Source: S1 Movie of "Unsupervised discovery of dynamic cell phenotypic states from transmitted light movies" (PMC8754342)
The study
The authors build a deep learning pipeline (UPSIDE) that segments unlabelled cells in brightfield images, learns shape and texture features without human labels, groups the cells by these features and links them between frames. They apply it to primary cells from an adult patient with acute myeloid leukemia (AML), sorted as CD34+CD38- leukemic stem cells and cultured with cytokines, with or without aryl hydrocarbon receptor inhibitors.

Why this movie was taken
It is a representative example of the raw AML timelapse data. It is a single brightfield panel (grey), with no fluorescent marker shown. Cells were cultured in 96-well plates coated with Retronectin and filmed with a 40X air objective; brightfield images were taken every 3-5 min for about 4 days. The printed clock runs from 001:07:54 to 001:16:54, which appears to be days:hours:minutes, so about 9 h. The white scale bar has no stated length. The caption does not say whether inhibitor was present.

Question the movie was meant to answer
What do the cultured AML cells look like in brightfield, how do they compare with one another in size, shape and texture, and what do individual cells do over time?

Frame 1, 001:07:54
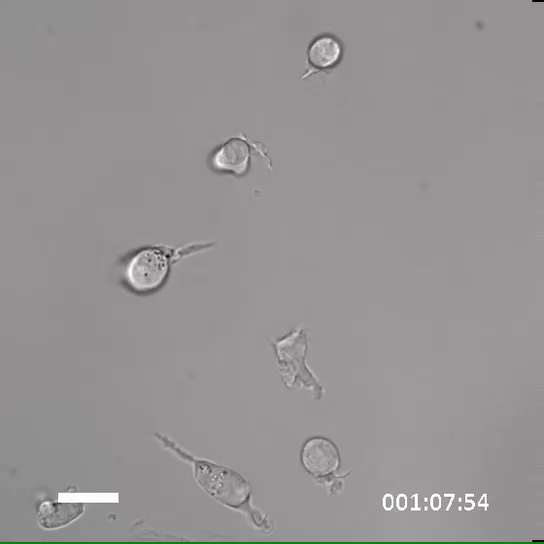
These are primary human leukemia cells sorted as CD34+CD38-, the fraction enriched for leukemic stem cells, now more than a day into the recording. In AML, such cells can self-renew or give rise to more mature blasts, and in other work aryl hydrocarbon receptor inhibition helps keep them immature. Cytokines supply survival and growth signals. Retronectin, a fibronectin fragment, offers binding sites for the integrins VLA-4 and VLA-5, so these normally loosely attached blood cells can grip, polarize and crawl using actin protrusion and myosin contraction. The film asks whether form and behaviour alone reveal distinct states, and whether single cells switch between them.

The population is already mixed. Several cells keep a compact, rounded body with one thin or ruffled process, suggesting polarity with a small adhesive contact, though one frame cannot tell a leading edge from a trailing uropod. One cell is flattened and ragged-edged, so probably spread on the substrate, while another is stretched into a spindle between two opposite processes. The spindle cell and the large oval cell hold conspicuous granules or vesicles, in the oval cell clustered near the base of its process; these could be lysosomes, lipid droplets or vacuoles. Without markers, neither granularity nor shape establishes stemness or differentiation. The cells are sparse, and none shows an obvious division or fragmentation.

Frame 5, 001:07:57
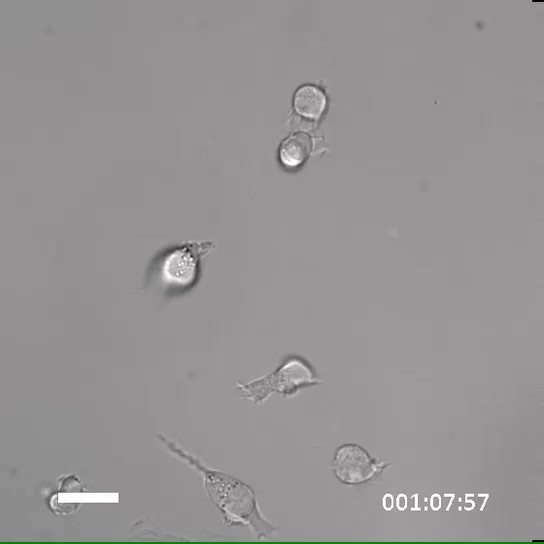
These cells are crawling, and several pull their bodies toward a process that already grips the substrate. The granular oval cell shows this best: its body advanced while the process tip stayed almost in place, so the process shortened. Probably actin protrusion and integrin adhesion anchor the front, and myosin contraction draws the raised, rounded body after it. The lower rounded cell also moved toward its process side, which favours a leading edge over a uropod in these cells. The spindle cell is different: its body shifted away from a tip that stayed fixed, stretching that process like a trailing tail, while its opposite end broadened.

If identities hold across this three-minute gap, the two upper cells moved toward each other and now nearly touch through thin extensions; this is an encounter, not a division. Differing directions argue against fluid flow. The flattened cell has gathered into a thicker body with a ragged lamella, a shape switch within minutes. The oval cell's granules turned from dark to bright, probably through a focus shift.

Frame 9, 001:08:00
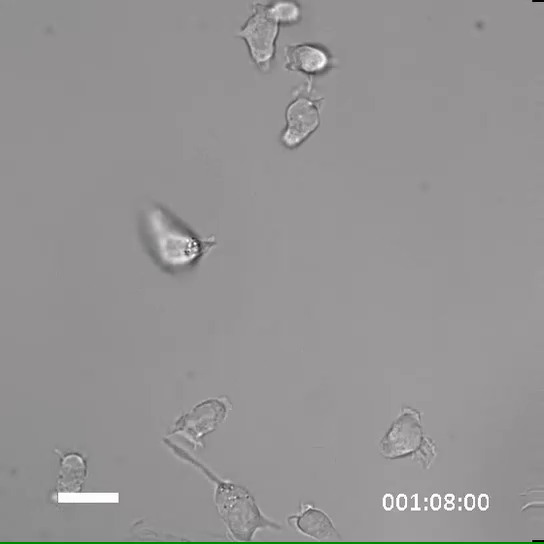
The cells have switched quickly from rounded, weakly attached bodies to flatter, polarized crawlers. The ragged cell appears to have travelled about its own full length, lamella included, in three minutes, toward its former lamella, and now spreads a broad edge against the spindle cell's tail tip. That is a rapid, amoeboid pace, which supports the lamella as its front, although such jumps make identities uncertain. The lower rounded cell probably also moved toward its process side and now bears a fan-like ruffle.

The spindle cell's tail tip again stayed almost fixed as its body edged away, consistent with slow rear detachment. The oval cell weakens my earlier traction reading: its process tip held while its out-of-focus body swung around and elongated, so the process is better described as an anchor. Granules remain packed beside it.

The upper pair has moved apart but stays nearly linked by a thin strand, probably a membrane tether or retraction fibre. Other cells have entered at the field edges, so the higher count does not imply division.

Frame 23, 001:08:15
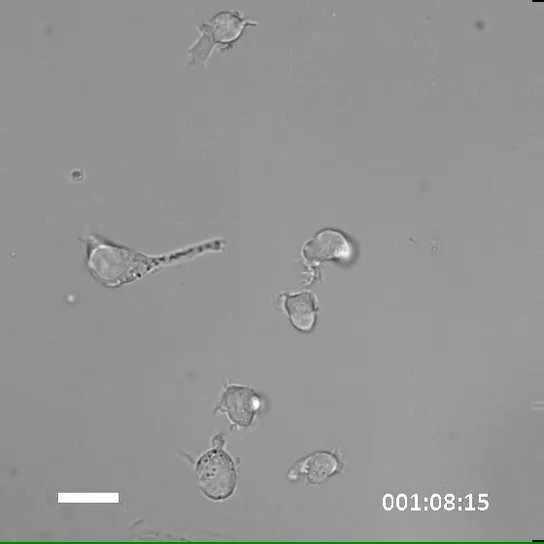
The cells now separate into two behaviours. Several smaller cells crawl persistently, covering about a body length or more every three minutes, with ruffles mostly leading and a smooth knob trailing. That knob is probably a uropod squeezed by rear myosin, opposite actin-driven protrusion. One of them climbs past the others and then curves back toward the centre, swinging its ruffles to the new front, so cells can turn without dividing.

The larger granular cells stay comparatively put and remodel. The raised oval cell first elongates and settles onto the substrate, sprouts a second edge opposite its process, then lengthens the process after a brief shortening. Dark granules line up inside it, probably carried by microtubule motors or cytoplasmic flow.

The spindle cell rounds up, withdraws its far process and shifts toward its tail tip, which corrects my rear-detachment reading: the tail acted as an anchor. It now puts out a blunt protrusion beside the tail's remnant.

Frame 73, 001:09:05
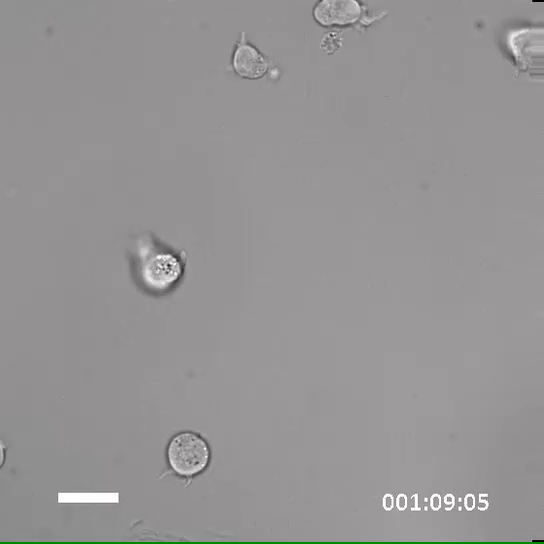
The two large granular cells have given up their spread, polarized shapes and rounded up, probably because myosin-driven cortical tension now outweighs adhesion and protrusion. The upper one withdraws its long process in stages: it shortens, partly re-extends with granules inside, briefly faces a second process at the opposite end, then shrinks to a stub. Its granules stay at the process base and finally bunch over a raised body, whose blurred protrusion suggests partial lift-off from the Retronectin.

The lower cell, the former spindle, rounds, puts out processes again, then rounds once more, keeping only thin fibres and scattered granules. Because it has reversed this once, its rounding need not mean mitosis; neither cell shows a furrow or daughters.

Smaller crawlers largely pass out of view, so the emptier field reflects migration more than death. Two of them, already separate at 08:15, meet ruffle-first by 08:18, round up in contact at 08:21 and part by 08:27. The pair resembles sisters but is an encounter, a caution for reading divisions from touching spheres here. Small granular bodies, probably cell debris, drift across the lower field at 08:30-08:42 and lie beside a cell near the top at 09:05.

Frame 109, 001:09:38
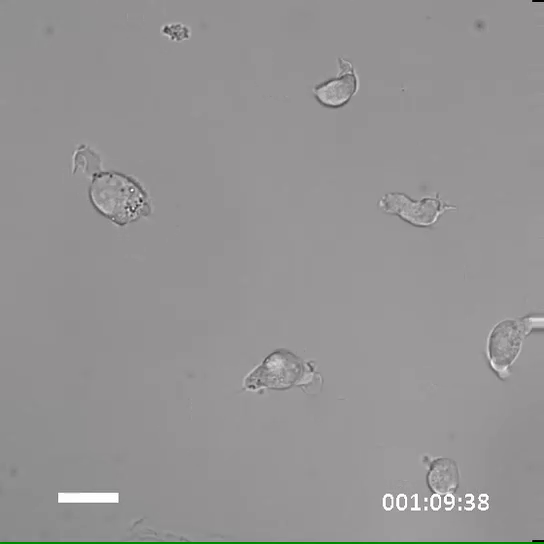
The two rounded granular cells recover polarity, so their rounding was a reversible pause; with no furrow or daughters seen, mitosis looks less likely. The upper cell resettles first, within three minutes, sprouting processes and shifting toward them with its granules behind. It then stalls as processes form at both ends and even drifts slightly back toward its granule side, as if competing protrusions or adhesions pull against each other.

The lower cell stays round for about 20 minutes. Its granules gather on one side, a thin ruffle appears opposite, and it then elongates and crawls ruffle-first with a granular, tapered rear, so the larger cells are not inherently sedentary. Known leukocyte organization, with the centrosome and many organelles behind the nucleus, could explain this arrangement.

Earlier, a small cell touches the still-round lower cell with its bright knob, then apparently leaves knob-last, supporting the uropod reading. The contact precedes repolarization, but cannot be shown to trigger it.

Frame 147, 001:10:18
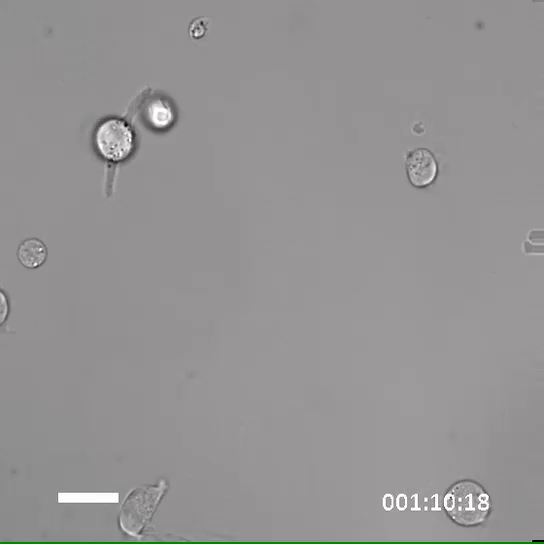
The cells move from active crawling to widespread rounding by 10:18. The upper cell keeps trying competing fronts: its ruffled process elongates opposite a forked granular one, then gives way to a process on another side. Granules move out into a thin lamella at the former rear (10:06-10:09), so their position does not fix its polarity. By 10:15 it is a raised sphere still tethered by two opposite arms, probably as cortical tension lifts the body while end adhesions hold. The bright sphere beside it at 10:18 is not a daughter: a smaller crawler enters beside it at about 10:09, keeps a clear gap at 10:12-10:15, and rounds up only on reaching its arm.

The lower cell crawls granules-last, drawing out a long tail by 09:51-09:54 and reeling it in by 10:00. Followed step by step, it is the round granular cell at lower right at 10:18. Because several cells round within a few minutes, a shared disturbance is possible, though they do not all round at once.

Two small granular bodies drift along similar paths, supporting passive debris. I should therefore soften my dismissal of fluid flow, though the polarized cells still reshape actively.

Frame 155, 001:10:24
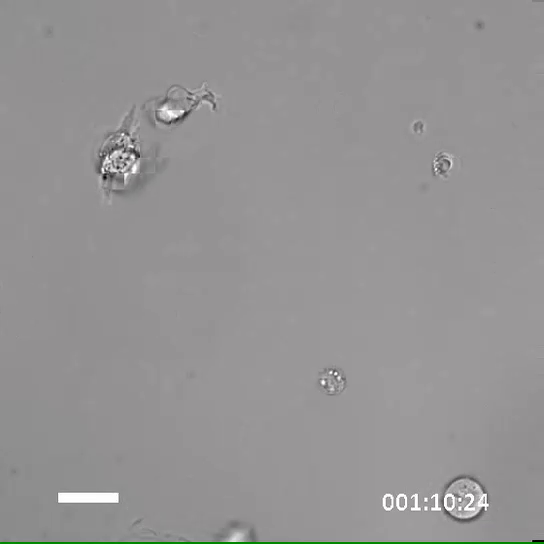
The upper tethered cell stays rounded: its lower arm widens and takes in a row of dark granules by 10:21, then narrows to a point by 10:24 with the body still a smooth granular sphere between two opposite arms. Cortical tension probably holds the body round while a little cytoplasm moves into and out of an anchored arm; the broken-up texture that follows is video compression and is no sign of a furrow. Its bright neighbour does leave the rounded state, growing a thin process by 10:21 that becomes ragged and forked as the body elongates, so it was probably paused rather than dying.

If identities hold, a round granular body and a smaller one travel far along nearly parallel paths without visible protrusions, covering similar distances in each three-minute step, which strengthens the case for flow. The widespread rounding I described therefore probably mixed detached, drifting bodies with anchored cells that could repolarize. The lower-right cell briefly shows a short process, then rounds more tightly.

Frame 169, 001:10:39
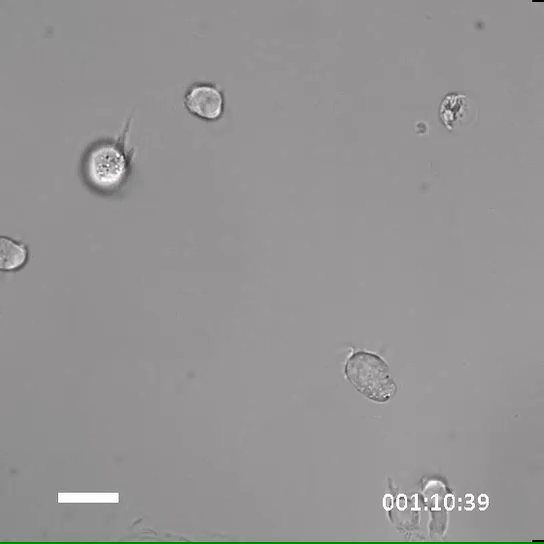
The cells alternate between gripping and polarizing on one hand and rounding on the other, each on its own schedule. The tethered upper cell is still a granular sphere at 10:30 and through this interval. It loses its lower arm by stages, while the upper one persists as a taut anchor and a short process forms beside it. No furrow or daughters appear, so this remains a rounded, anchored cell.

Its neighbour advances toward its forked, ruffled end, draws in its tapered rear and rounds up almost in place. The lower-right cell does the opposite: round at 10:30, within three minutes it extends ruffles at one end and a granular knob at the other, crawls ruffle-first, then slows as the knob merges into an oval body. That again supports a myosin-squeezed uropod and shows its rounding was reversible.

A granular body near the top probably drifts several diameters without visible protrusions, while a smaller one beside its final position stays put, probably stuck to the substrate.

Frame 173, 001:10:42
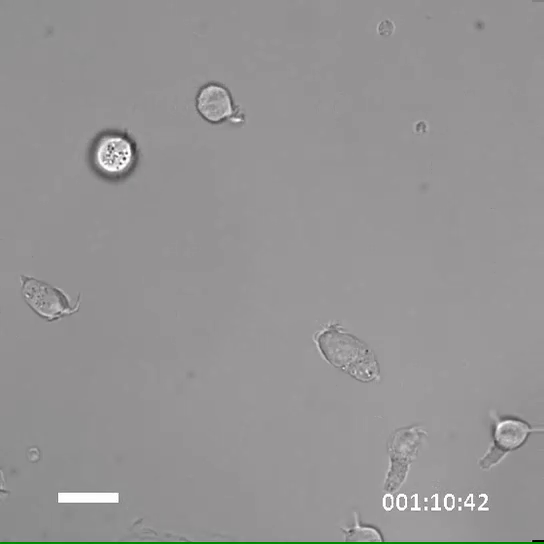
The tethered upper cell finishes rounding: within three minutes its long arm and the short process beside it are almost gone, and the body has shifted toward where they were rooted. Cortical tension has probably drawn the cell toward its last anchor as it withdrew or released its grip. It is now a compact sphere with scattered granules and no furrow. Because this rounding is more complete than before, preparation for mitosis stays possible, alongside another pause or detachment.

Other cells do the opposite. The neighbour stays round but pushes out a new bright process, probably beginning to repolarize. The lower-right cell speeds up again, elongating and crawling ruffle-first with granules in its rear. The cell entering from the left probably does likewise, with granules behind and a curled process ahead. Near the bottom, another ruffled cell trails a long granular rear, making this layout common here. These divergent headings favour self-driven crawling over flow.

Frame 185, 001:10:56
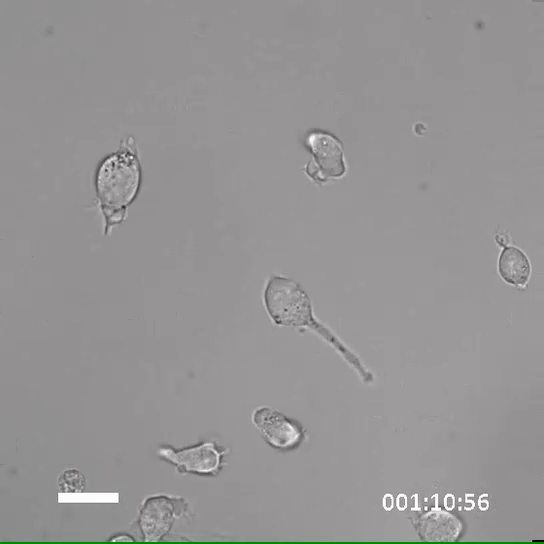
The upper granular cell returns from rounding to a spread, polarized form, so I should drop mitosis as the likely explanation: it never furrows. It stays spherical through 10:48 while a fine process grows at one end, then a blurred bulge appears opposite by 10:53. Within the next three minutes the body settles into an oval with ruffled processes at both ends, its granules crowded toward the first. Cortical tension has probably eased, letting protrusions find new adhesions.

The central crawler shows incomplete rear release. Its tail tip stays nearly fixed while the ruffled body advances, drawing the granular rear into a long, thin tail. Persistent integrin adhesion probably holds the tip while granules become trapped along the tail. By 10:53 the body rounds and its advance slows, perhaps because of tail tension, but it then becomes angular again without withdrawing the tail.

The neighbour also repolarizes, changing shape repeatedly as it crawls away from the upper cell.

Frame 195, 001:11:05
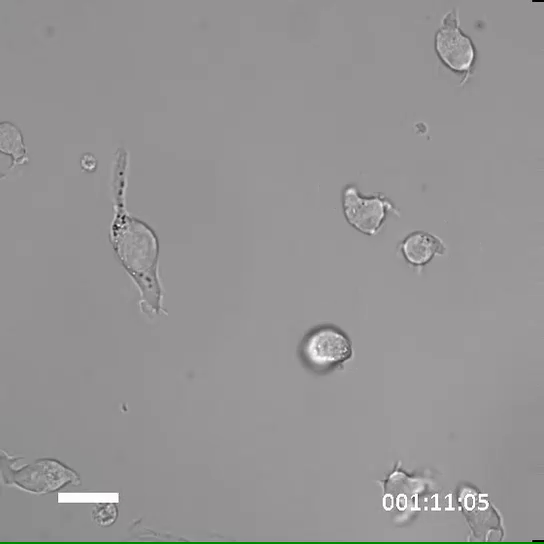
The two large granular cells swap states, each depending on which end keeps its grip. The upper cell resolves its competing fronts in favour of the ruffled end away from its granules. It lengthens, then moves its body about a body length that way while the opposite tip stays almost fixed, drawing out a tail lined with granules. A few granules also enter the front process, so the rearward bias is not absolute.

The central crawler does the reverse. Within three minutes its body rounds and its tail tip slips inward; then, with the tip nearly still, the body is drawn back toward it as the tail shrinks to a knob, then almost vanishes. Its front probably lost adhesion while contractility reeled in the tail, supporting the tail-tension idea. It ends as a raised, rounded body without a furrow, so a pause fits, though mitosis cannot be excluded.

The neighbour and the right-hand cell crawl closer together, the latter probably with its process trailing.

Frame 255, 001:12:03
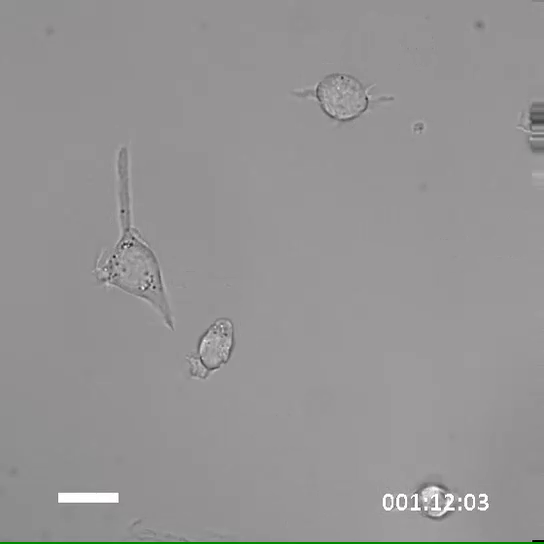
The large granular cell reverses direction without fully releasing either end, so its choice of front at 11:05 did not last. Its lower ruffle narrows to a tapered strand by 11:14-11:23 while the body shifts back toward the granular process. By 11:32 that process is short, broad and ruffled, and the opposite one is the tail. The body then returns, and by 12:03 the upper process is again long and thin. Its tip wanders only slightly, so integrin adhesions probably hold both ends while contractility and competing protrusions shuttle the body between them. Most granules leave the upper process and surround the body, weakening granule position as a polarity marker. A smaller cell touches its lower ruffled end at 11:54 and is clear by 11:57. That end is then pointed, ruffled again at 12:00 and pointed at 12:03, so it was cycling anyway and contact-induced collapse is unsupported.

The former central crawler was only pausing. By 11:11 it is probably the large cell flattened against a small one, and it then crawls toward the top with its granules at the rear. It is a sphere by 11:38-11:41, reshapes and moves at 11:44-11:57, and rounds again near the top with two opposite thin arms and no furrow, resembling the earlier tethered rounding.

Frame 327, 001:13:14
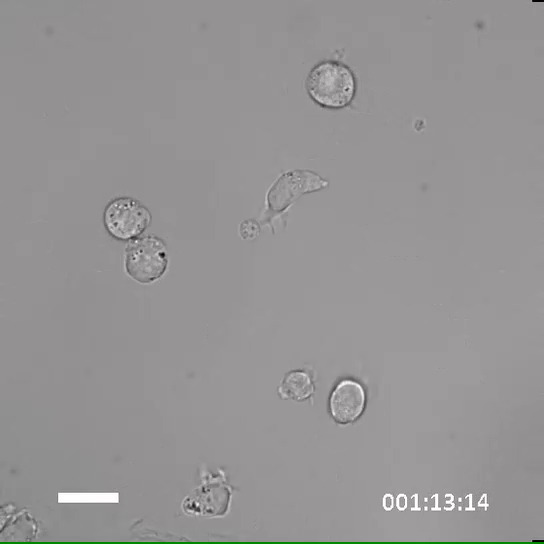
The large granular cell divides, the first convincing division in these notes. At 12:27 it is still spread and processed, with a smaller cell pressed against it. It loses both processes by 12:30-12:33 and becomes a large sphere, probably through mitotic adhesion loss and rising cortical tension. The sphere persists, slightly oval, until 12:51. At 12:56 a deep cleavage furrow pinches it into two lobes still joined by a broad waist, and by 12:59 two nearly equal round cells touch in its place. Rounding to furrow therefore takes about 20 minutes. Each daughter covers a little over half the mother's footprint, close to what halving her volume would give, and both carry granules, so no newcomer is involved.

The daughters stay round and touching at 13:14; a midbody bridge may remain, but none is resolved. Granules reach both, and their uneven pattern does not show asymmetric fate. Rounding alone remains a poor mitotic sign here: the earlier ones reversed.

The top cell holds its arms as clumps of granular debris drift past it at 12:18-12:21, alternates them, then becomes nearly armless and spherical by 13:14: pause or mitotic entry.

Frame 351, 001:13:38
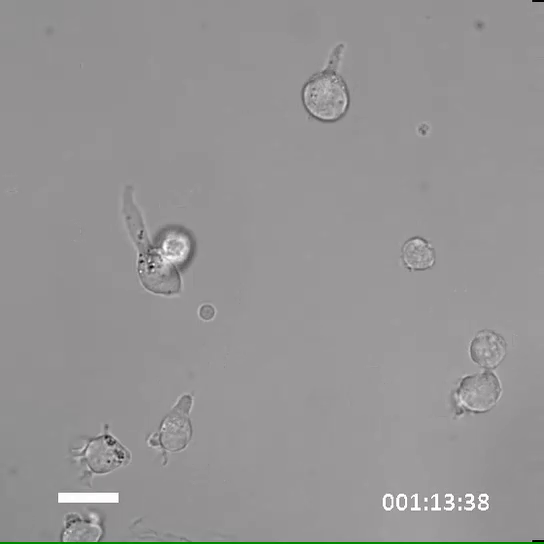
The two daughters leave mitotic rounding and re-enter interphase shape within about 12 minutes, each on its own schedule. By 13:20 one puts out a short process, by 13:23 the other has a bulging one, and by 13:26 both are spreading, probably as cortical tension falls and integrin adhesions re-form. If identities hold, they pivot and exchange places while still touching. At 13:29 they pull apart into a V, yet a tapered, granular tail and fine strand join them: a persistent midbody bridge or simple cell adhesion would explain this.

One daughter then keeps a long process, which dark granules enter by 13:38, while its sister rounds again and rises out of focus against it. This contrast in shape need not mean different fates.

The top cell stays spherical without a furrow, tries short processes at several sites, then extends a thicker one upward. That favours another reversible pause over mitotic entry. The touching pair at right is an encounter, since the cells were apart at 13:35.

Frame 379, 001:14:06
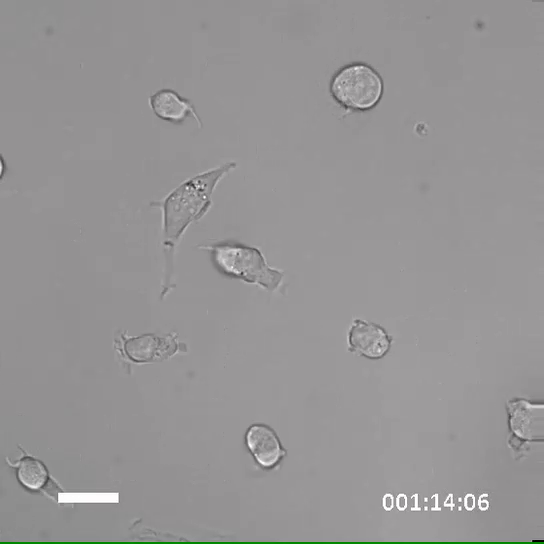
The two daughters come apart just over an hour after the furrow, and each becomes a polarized cell. The spread daughter redistributes granules along its body, then sends a new process away from its sister by 13:50, keeping a long tail that runs past or beneath her. The sister stays raised, briefly elongating off the substrate, and only settles and ruffles on her far side by 13:57. The two still touch at 14:00-14:03; by 14:06 the sister has a blunt front pointing away and a thin rear fibre, with a clear gap between them. Opposed traction probably broke their contact; whether this was abscission or lost adhesion cannot be seen. Both still look viable, and their different timing does not establish different fates.

The top cell withdraws its arm by 13:44 and stays nearly spherical, its footprint unchanged, despite passing contact with smaller cells. It has now been mostly round for about 50 minutes without a furrow, more than twice as long as the dividing cell took, which favours a long interphase pause over ordinary mitosis.

Near the bottom, a crawler draws out a long tail that becomes beaded, probably membrane thinning under tension while its tip adheres.

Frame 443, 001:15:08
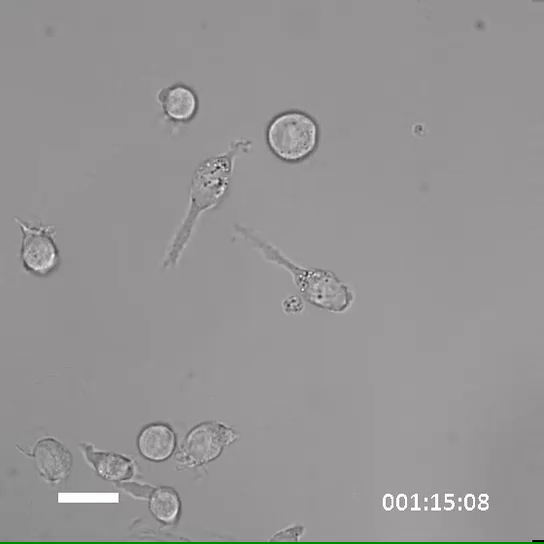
The daughters meet again before they crawl apart, each with its own way of choosing a front. The lower daughter turns back after 14:06, and by 14:15-14:18 her process and a broad side lobe lie against her sister. The bodies part by 14:21, but the sister then forks and sends an arm to the tip of the lower daughter's tail at 14:24-14:27. So their first separation was not lasting, and the renewed link could be simple adhesion.

The lower daughter then commits: from 14:36 to 14:48 her body advances away while the tail tip stays nearly fixed, drawing out a long tail with granules packed at its base. Her sister moves over that fixed tip, which touches her flank at 14:42-14:51. The lower body then rounds and almost stalls, and by 15:08 the tip has slipped slightly inward, probably as tail tension loosens its adhesions. The upper daughter shifts upward by 14:59 into a broad, granule-filled front that is thin and ruffled again by 15:08. Small cells touch her processes beforehand, without stopping this move.

The top cell relocates, shows two opposite thin arms at 14:45-14:54, then ends as a smooth sphere. A faint central band is visible, but a similar one was there at 14:48 with arms out, so nuclear texture is likelier than aligned chromosomes.

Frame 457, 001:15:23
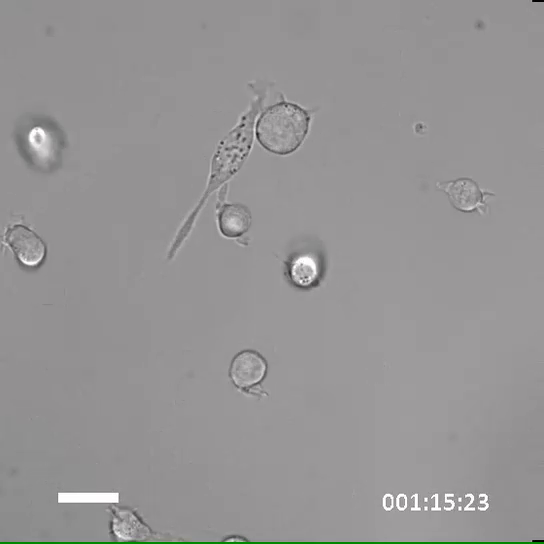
The lower daughter swings from spreading to full rounding. Her front flattens into a broad, two-cornered lamella by 15:14, then collapses within three minutes into a raised sphere with the tail still anchored and a short granular knob opposite. Between 15:20 and 15:23 the thick tail disappears although the body hardly moves, leaving only a faint short thread along its old line. Its tip may have let go, or the tail may have thinned below view as the body lifted; either differs from 11:05, when the body was pulled to a fixed tip. A small crawler touches the tip at 15:20, but a causal link is unproven.

Her sister does the opposite: granules enter the front process, then spread through a flattened spindle as the body advances over a roughly fixed tail. That crawler squeezes between the sister and the top cell, ruffles mostly leading, without stopping either.

The top cell spreads and sprouts ruffles by 15:11, then rounds partly with short spikes and no furrow, behaviour expected of an interphase cell rather than a metaphase one.

The granular body beside the lower daughter sweeps out of that area by 15:11, probably as debris drifting in flow while the anchored cells hold.

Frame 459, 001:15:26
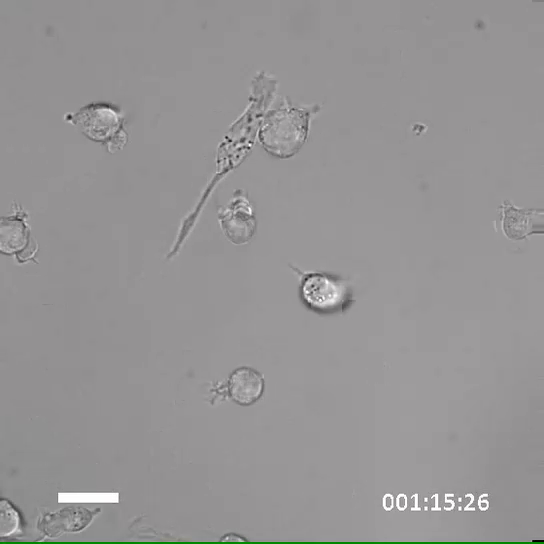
The upper daughter strengthens its polarity: its front fans into a wider, thin lamella while the tail tip holds nearly still and the tail thins around a small swelling. Granules now sit mostly in the rear of the body. Actin-driven spreading may exclude organelles from the front, so their earlier advance did not fix them there.

The lower daughter begins to leave its sphere, becoming oval and shifting farther from its former anchor. The thin fibre it trails lies along the line of the old tail, and its visible end moves most of the way with the body, so no firm new adhesion is shown. The blurred far side suggests partial lift, making drift on a slack tether the likelier reading.

The small crawler stops reaching along the upper daughter and gathers its membrane into stacked ruffles facing her. The bottom round cell swings its ruffle to another side with little body movement, showing that its front can relocate while the body stays rounded. The top cell becomes slightly angular around its short processes, still without a furrow.

